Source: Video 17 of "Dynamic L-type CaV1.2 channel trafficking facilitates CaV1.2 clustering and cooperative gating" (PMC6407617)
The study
The authors express fluorescently tagged CaV1.2 channels, with accessory subunits, in tsA-201 cells (derived from human embryonic kidney cells), film the channel-containing structures in live cells, and test what microtubules and actin filaments do in their movement and in channel function.

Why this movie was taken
It is the drug-treated condition of a membrane dye experiment; vehicle-treated cells were filmed separately. Cells were treated with nocodazole (depolymerises microtubules) plus cytochalasin-D (depolymerises actin), 10 µM each, the paper's standard treatment being 6 h before imaging. Red is CaV1.2-RFP. Green is FM 1-43, a dye that fluoresces in membranes, perfused onto the cells after about 10 time points and kept on; red and green overlap looks yellow. Single merged panel, spinning-disk confocal, shown as maximum intensity projections of z stacks (0.5 µm steps). Room temperature. The printed clock runs from 0 to 570 s over 191 frames, about 3 s per frame. Scale bar 10 µm. The drug treatment is not labelled in the frames.

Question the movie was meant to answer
With microtubules and actin depolymerised, how do the CaV1.2-containing structures behave, and where does the membrane dye go over time?

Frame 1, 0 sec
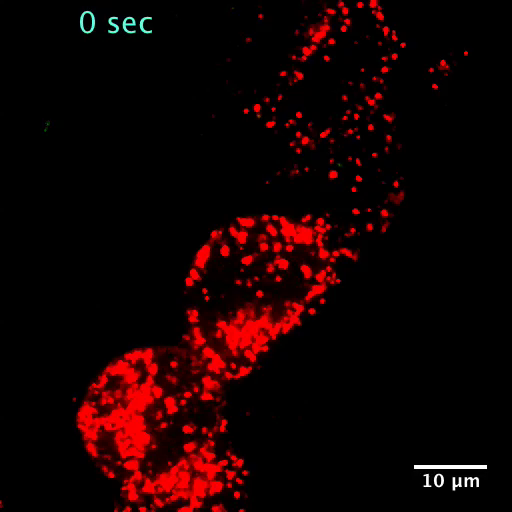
These tsA-201 cells make CaV1.2, a voltage-gated calcium channel whose pore subunit is built in the endoplasmic reticulum and, with its accessory subunits, carried in membrane compartments toward the plasma membrane, then recycled or degraded. In untreated cells generally, motors haul such carriers along microtubules, while cortical actin shapes endocytosis and short-range movement near the surface. Here nocodazole and cytochalasin-D should have removed both systems, so the test is whether channel-bearing structures still move, and whether FM 1-43, which fluoresces on entering the outer leaflet of the plasma membrane, stays there or reaches them.

At clock 0 the dye has not been added and essentially no membrane is stained, so the CaV1.2-RFP signal stands alone. The channel sits mostly in discrete puncta and clumps rather than in a continuous surface outline. The uppermost cell holds scattered separate puncta, whereas the two rounder cells below carry dense, merging aggregates, probably reflecting higher expression. Punctum-poor zones in these cells are probably nuclei. Dispersal without one tight juxtanuclear cluster would fit microtubule loss, but no control is shown here. Because z-stacks are projected, puncta over the cell body could be internal or at the surface, and one frame cannot reveal motion.

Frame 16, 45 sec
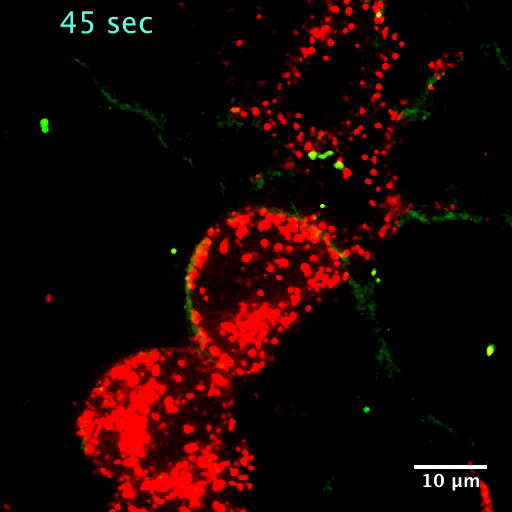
FM 1-43 has reached the cells and is inserting into outward-facing plasma membrane, so surface and interior begin to separate. By 45 s it traces part of the middle cell's rim, and faint lines of membrane appear where CaV1.2 is nearly absent, probably the borders of neighbouring cells expressing little or no channel. Along the rim many CaV1.2 clumps lie just inside the dye line, with some overlap. They could be just under the membrane or in it, since blur and projection merge the two. Puncta over the cell body remain unstained, consistent with internal compartments, though staining is still incomplete.

Before the dye, most CaV1.2 puncta move little and show no obvious long runs, as expected without filament tracks. The main exception comes early: over about the first 21 s the middle cell's channel pattern shifts by roughly 0.7 µm while its body puncta dim and reappear, probably a focus change with some settling of the cell. From 24 to 42 s the arrangement holds almost exactly, and dye arrival brings only a slight further change. The brightest dye spots are probably debris; at least one was faintly visible at 0 s, so they are not evidence of endocytosis.

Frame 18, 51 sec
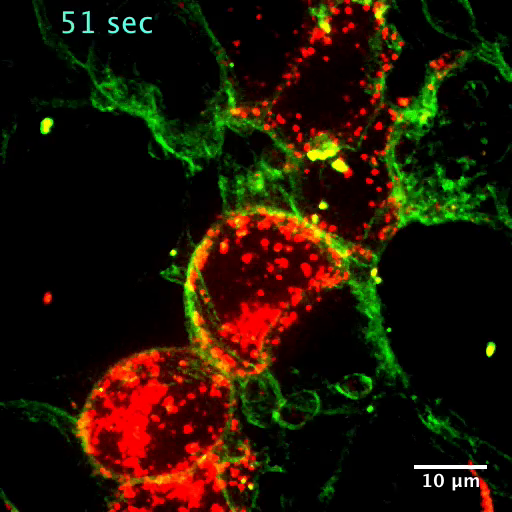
FM 1-43 is rapidly filling the outward-facing plasma membrane. Between 45 and 51 s, faint traces become nearly continuous outlines around the channel-expressing cells and the channel-poor membrane beside them. Such fast, widespread staining fits dye partitioning directly into lipid, which needs neither cytoskeleton nor endocytosis. Small rings next to the rounded cells are probably blebs or rounded protrusions, as can occur when the cortex is weakened, though they may predate staining.

Most CaV1.2 puncta inside these outlines stay dye-free and nearly stationary, supporting an internal pool that surface dye has not reached. Overlap grows along the rims, where channels could be in the membrane or just beneath it. The extracellular-looking bright spots also turn yellow as they brighten, so FM 1-43 bleed-through could mimic channel overlap.

The dye now traces a border beneath the lowest rounded cell, so the dense channel signal beyond it, earlier grouped with that cell, probably belongs to another.

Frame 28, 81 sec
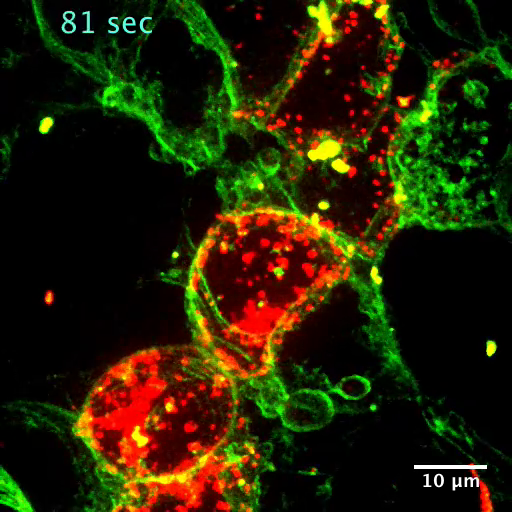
FM 1-43 has now stained most of the exposed plasma membrane, and a few small dye-positive sites appear over the channel-rich cells. In the middle and lower rounded cells, these spots emerge beside or over CaV1.2 clumps from about 54 to 57 s, then brighten almost in place. That pattern fits dye filling membrane already there, perhaps surface folds or invaginations still open to the outside, better than carriers moving inward. Some rapid endocytosis is possible, and the projection cannot rule it out.

Most CaV1.2 puncta, especially in the upper cell, remain dye-free and nearly fixed, so much of the pool still looks internal and poorly mobile. The channel-poor cell beside it gains a coarse network of dye, probably folded surface membrane, though internal membrane could contribute.

The middle cell's lower-right margin indents over about 51 to 63 s, and its lower clump is compacted against a newly dye-lined inner border. The puncta of the upper cell hold their pattern through this, so the margin probably deforms locally, perhaps as perfusion starts, rather than the whole field changing focus; the clump moves with the margin, not by channel transport.

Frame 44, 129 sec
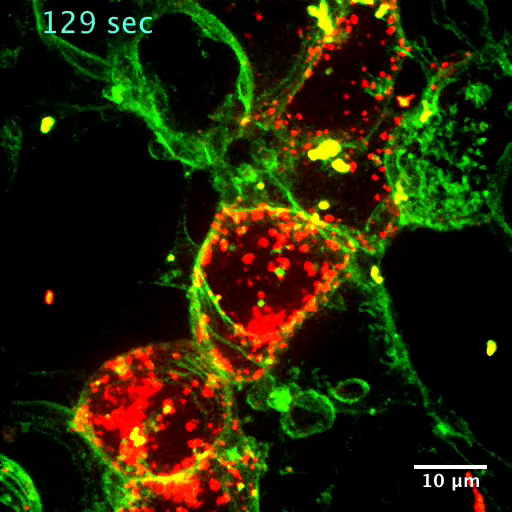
The cells are slowly changing shape, while CaV1.2 structures show little independent movement. The middle cell's indented lower-right border fills out between 81 and 129 s, and the CaV1.2 puncta lining it shift with the border. A channel-poor process beside the upper cell also bows and splits around a small gap. These local, gradual changes look more like soft cell margins relaxing or swelling than a uniform stage shift, although focus drift could contribute. Loss of cortical actin would probably make such deformation easier.

Most puncta in the upper cell keep their relative positions with small jitter and no clear long runs, which fits confined motion without tracks.

FM 1-43 remains mainly on surface outlines and folds, and most interior puncta still lack it. Beside the large bleb-like ring, loose dye-stained membrane condenses into a bright patch by about 114 s. This probably reflects membrane folding or collapse, and with almost no CaV1.2 there, it offers no evidence of channel uptake.

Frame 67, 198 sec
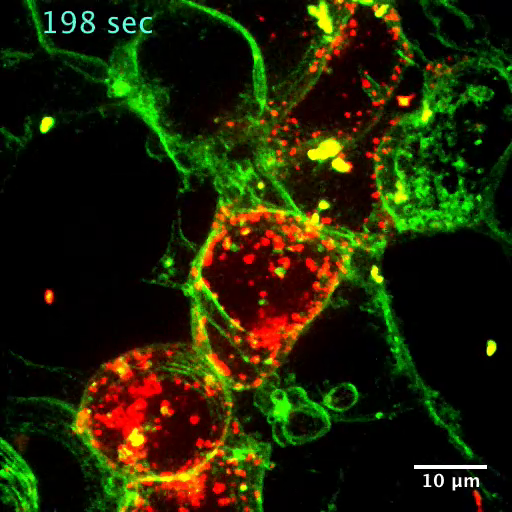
The cells continue to deform, carrying CaV1.2 structures with them rather than sending them on independent journeys. The middle cell's lower-right margin flattens as its lower end extends slightly, and its channel-bearing clump loosens into a more granular patch. The lower rounded cell loses its pointed left corner, and its aggregate resolves into separate clumps. Because stray bright spots outside the cells stay fixed, a lateral stage shift cannot explain this. Soft margins and swelling or rounding are plausible, with some focal change possible.

In the upper cell, puncta near the channel-poor neighbour increasingly line their shared border. They shift gradually and show no clear directed runs, so border movement probably repositions them.

FM 1-43 still marks mainly surface membrane, without progressive filling of the CaV1.2 pool. In the channel-poor cell, its network opens into wider gaps and separate spots, probably as folds rearrange, though some endocytosis could contribute. The bleb-like membrane next to the rounded cells also reshapes into several adjoining rings, almost without CaV1.2.

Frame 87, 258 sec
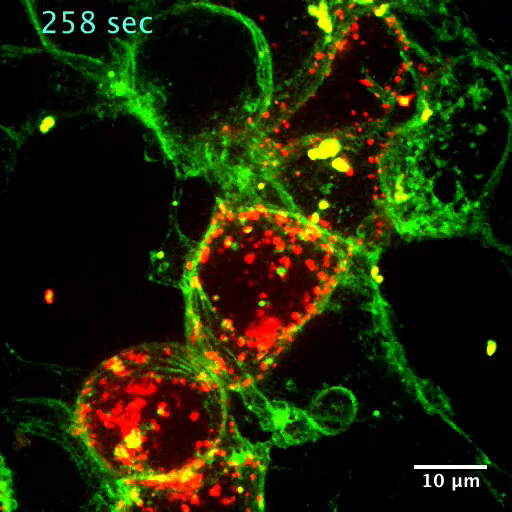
Membrane protrusions are exchanging volume while most CaV1.2 structures stay put. Next to the rounded cells, the larger bleb-like ring shrinks and crumples into the dense membrane patch as the adjoining smaller ring swells steadily from about 4 to 6 µm. This probably reflects fluid flowing between connected blebs under weak cortical restraint, though focus drift could contribute. Both remain almost free of channel, so this is membrane remodelling rather than CaV1.2 traffic.

In the middle cell, the lower lobe narrows and its dye-lined inner border breaks into fine folds. The elongated channel clump there splits into smaller pieces within the deforming membrane, whereas puncta over the cell body hold their arrangement.

Two dye-positive spots beside channel puncta there also persist almost in place, favouring static surface pockets or tethered compartments over travelling endosomes. A few more overlaps appear near the folds, but most of the CaV1.2 pool remains dye-free after more than 200 s of exposure.

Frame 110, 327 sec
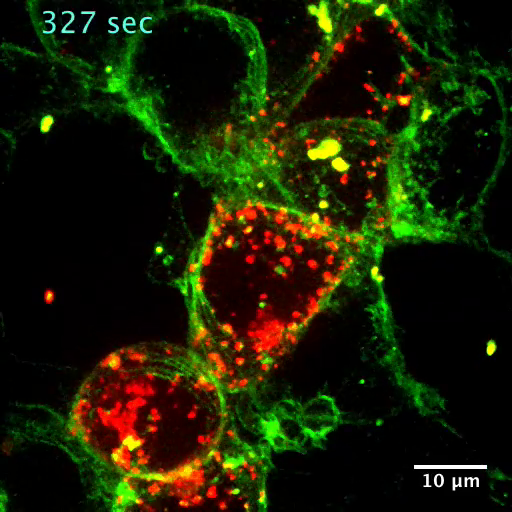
The channel-poor membrane keeps remodelling while the CaV1.2 pool stays confined. The bleb that had been swelling now deflates: it stays round until about 282 s, then becomes angular and shrinks to a crumpled ring with small scalloped folds by 327 s. From about 306 s, small rings roughly 2 to 3 µm across open beside the dense patch at its base. They fit my earlier idea of fluid moving between connected blebs, although fluid returning to the cell or leaking out could also leave slack membrane.

Below the upper cell's punctum-poor zone, an arched dye-lined border sharpens into a complete dome by about 300 s, so the region beneath it is probably a separate channel-expressing cell rounding up, or its border coming into focus. The channel-poor cell beside it draws its dye-stained network toward a straightening shared border, and nearby thin processes shorten or fade. Retraction is likely, though focus drift could contribute, and could also explain why the upper cell loses some puncta from view.

In the middle cell, puncta in the lower lobe separate as its margin rounds, but the main clump and puncta over the body barely move. The same two dye-positive spots persist there, with no progressive dye filling of the CaV1.2 pool in the rounded cells, so most of it still appears separate from surface membrane.

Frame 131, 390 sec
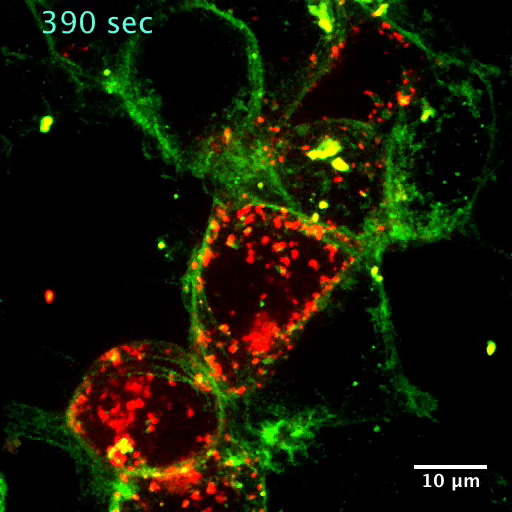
A new bleb inflates and then collapses, while most of the CaV1.2 pool remains confined. Beside the rounded cells, as the older ring crumples, a fresh ring balloons from the base of the dense patch within about 6 s (333 to 339 s) and reaches 4 to 5 µm. It stays rounded until about 370 s, then gives way with the other rings to ragged, dye-rich tufts by 390 s. Such rapid inflation means some cell or bleb still holds pressurised fluid, and its timing fits fluid passing from the failing bleb to its neighbour. Without an actin cortex to reshape them, blebs that lose fluid would probably fold up like this. They still contain almost no channel.

The middle cell's lower lobe tapers and pulls in, so its puncta crowd toward the contact with the lower rounded cell, which itself shifts about 0.5 µm toward its free side. Puncta over the body mostly jitter in place, consistent with passive carriage rather than motor-driven runs. One of the two persistent dye spots there becomes harder to separate from CaV1.2 signal, through either slight relative movement or dye loss; the other remains.

The channel-poor cell's far margin draws inward, and its membrane network breaks up further, with small isolated dye spots inside. These may be fold remnants or endosomes. Most CaV1.2 puncta still lack dye.

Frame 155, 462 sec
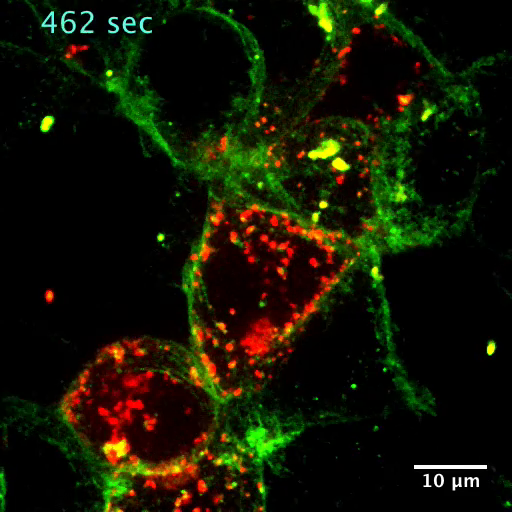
The soft cell margins are still deforming, but the CaV1.2 pool shows no clear sign of active transport. The lower rounded cell pushes its left side back out into a corner by about 426 s and keeps it, while stray spots outside the cells stay fixed. Its outline therefore fluctuates rather than simply swelling or rounding. Its CaV1.2 clumps largely keep their arrangement, as do the middle cell's puncta, so residual forces such as membrane tension or adhesion changes probably bend the margins without driving vesicle runs.

At the dye-rich membrane junction just above the middle cell, a diffuse CaV1.2 patch beside a small elongated spot brightens to a peak near 432 s and then weakens. It rises and falls in place with no run feeding it, so focus change or membrane tilting is likelier than delivery. A small CaV1.2 cluster in a distant thin process brightens in the same interval, with the same ambiguity.

The collapsed bleb membrane draws its ragged tufts into a more compact mass nearer the cells. The channel-poor cell's far margin fades and breaks up, consistent with retraction or focus drift, and its network presses farther into the upper cell's border. Even after about 7 min of FM 1-43, most interior puncta lack dye, and one of the two dye spots in the middle cell still holds its place.

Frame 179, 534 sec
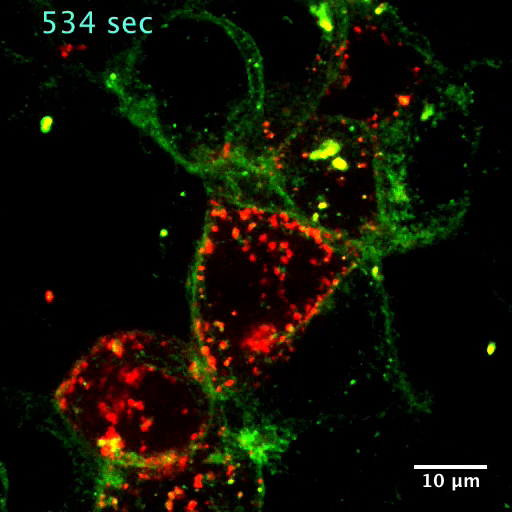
The CaV1.2 pool remains confined, and the soft cells still carry it as they deform. The lower rounded cell leans about 1 µm toward its free side, sharpening its corner, and its channel clumps and contact with the middle cell shift with it. Several stray spots outside the cells stay fixed, so this is local deformation. In the middle cell, the main clump and the puncta over the body largely keep their arrangement, again with no clear directed runs.

FM 1-43 dims gradually on surface outlines, folds and thin processes, and CaV1.2-RFP dims with it, by nearly a fifth in the two rounded cells over this interval. Stray spots outside the cells fade too, so bleaching probably contributes, with focus drift, and membrane loss need not be invoked. Redder rim puncta therefore need not mean that channels have left the membrane, nor fainter puncta that channel is being degraded. The last persistent dye spot in the middle cell fades in place, probably for the same reason, although a pocket could have flattened. The collapsed bleb membrane also loses its outlying tufts.

After more than 8 min of dye exposure, most interior CaV1.2 puncta in the rounded cells remain dye-free, which argues against substantial delivery of surface membrane to them.

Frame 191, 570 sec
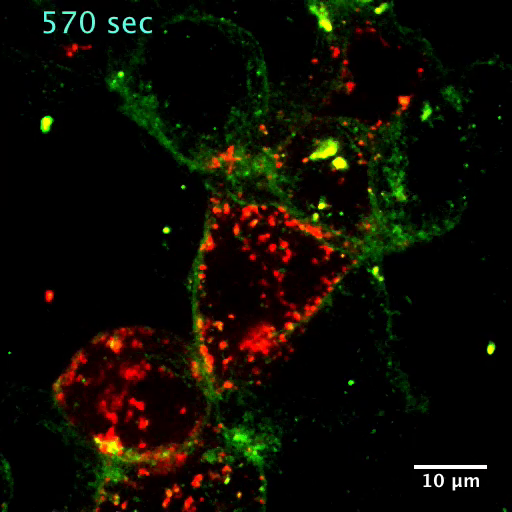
Most of the CaV1.2 pool ends the movie as it began, confined and passively carried by soft cells. The lower rounded cell creeps about 0.4 µm farther toward its free side, taking its clumps with it, while stray spots outside stay fixed. The middle cell's main clump and body puncta keep their arrangement.

The clearest channel change is at the membrane junction just above the middle cell, where the small elongated CaV1.2 spot again gains a neighbouring patch, with short branches, most clearly from about 552 s. A similar patch stood beside that spot near 432 s and faded by about 504 s, so the cluster is probably the same channel-bearing membrane coming back into view by focus or tilting rather than newly gathered puncta. No directed run feeds it.

FM 1-43 and CaV1.2-RFP keep dimming, and the collapsed bleb mass shrinks toward the cells. After nearly 9 min of dye, most interior puncta remain unstained, so this movie gives little evidence of surface membrane reaching them. On its own, it cannot show how much of this the drugs caused.

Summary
CaV1.2 is normally carried through membrane compartments to and from the cell surface, with microtubules and actin supporting that traffic. Here both filament systems should be lost, and FM 1-43 distinguishes membrane open to the outside from internal compartments. At 0 s CaV1.2 sits in puncta and clumps. The dye arrives at about 45 s and stains most exposed plasma membrane by about 63 s, faster than endocytosis would need, so it probably inserts directly into lipid. It also marks a few spots beside or over channel clumps.

From 81 to 570 s most puncta jitter in place or ride with their cells, and long directed runs are almost absent. The middle cell changes from rounded to nearly triangular, while the lower one creeps toward its free side. Channel-poor blebs swell and shrink in turn: one deflates between about 282 and 330 s, another balloons within about 6 s at 333 to 339 s, and all collapse into tufts by 390 s. Later both the dye and CaV1.2-RFP dim, and the upper cell shows fewer puncta, probably through bleaching and focus drift, with retraction possible. Most interior CaV1.2 puncta still lack dye at 570 s.

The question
The movie answers most of the question for these cells. CaV1.2 structures behave as a confined pool carried passively by deforming cells. Short straight runs (over 1.5 µm in about 12 s) are roughly ten times rarer here after the dye than in the paper's film of vehicle-treated cells, or in its dye film of cells with no drug stated, and they are absent from its separate film of cells given the same two drugs. Low motility therefore fits filament loss, though each film shows only one or a few cells. In another cell type, HL-1 cardiac cells, nocodazole likewise leaves CaV1.2 in a spotty pattern off its microtubule tracks (PMC6135870).

FM 1-43 stays mainly on surface outlines, folds and blebs. In the two rounded cells, overlap with strong interior puncta stays at a small minority and does not climb. A few sites persist, notably a clump in the lower rounded cell from 81 to 570 s, which could be a surface pocket, an endosome or bleed-through. In the upper cell the dye-positive share rises mainly because dye-free puncta drop out of view. In the dye film with no drug stated, by contrast, about 70% of strong puncta gain dye within 300 s. Yet a vehicle-treated cell in another dye film gains little in about 200 s, so uptake varies between cells and the limited uptake here cannot be firmly credited to the drugs. Dimming may hide weak uptake, and projection hides depth and vertical movement.

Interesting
1. Blebs contain almost no CaV1.2 while they swell, inflate anew and collapse (81–390 s). Surface channels may be scarce or anchored, or the blebs may belong to a channel-poor cell. The absence is clear, but its cause is uncertain; so is the source of pressure behind a 6 s inflation after actin loss. An extracellular epitope tag on CaV1.2, a freely diffusing membrane marker and photobleaching recovery would address the first, and staining for residual F-actin with myosin inhibition the second.

2. Cell margins keep reshaping, and the middle cell gains straight edges between its contacts (258–570 s). Residual actomyosin, membrane tension or changing adhesion could drive this. I am fairly sure of the deformation, not of the force. Staining for F-actin and tubulin, with myosin inhibition under volumetric imaging, would test it.

3. A CaV1.2 patch at the junction above the middle cell brightens to about 432 s, fades by 504 s and returns, branched, after about 552 s. Repeated appearance in one place favours channel-bearing membrane moving in and out of focus over puncta gathering without tracks. Confidence is moderate. Full z-stacks, with photoconvertible CaV1.2 to trace its source, would settle it.

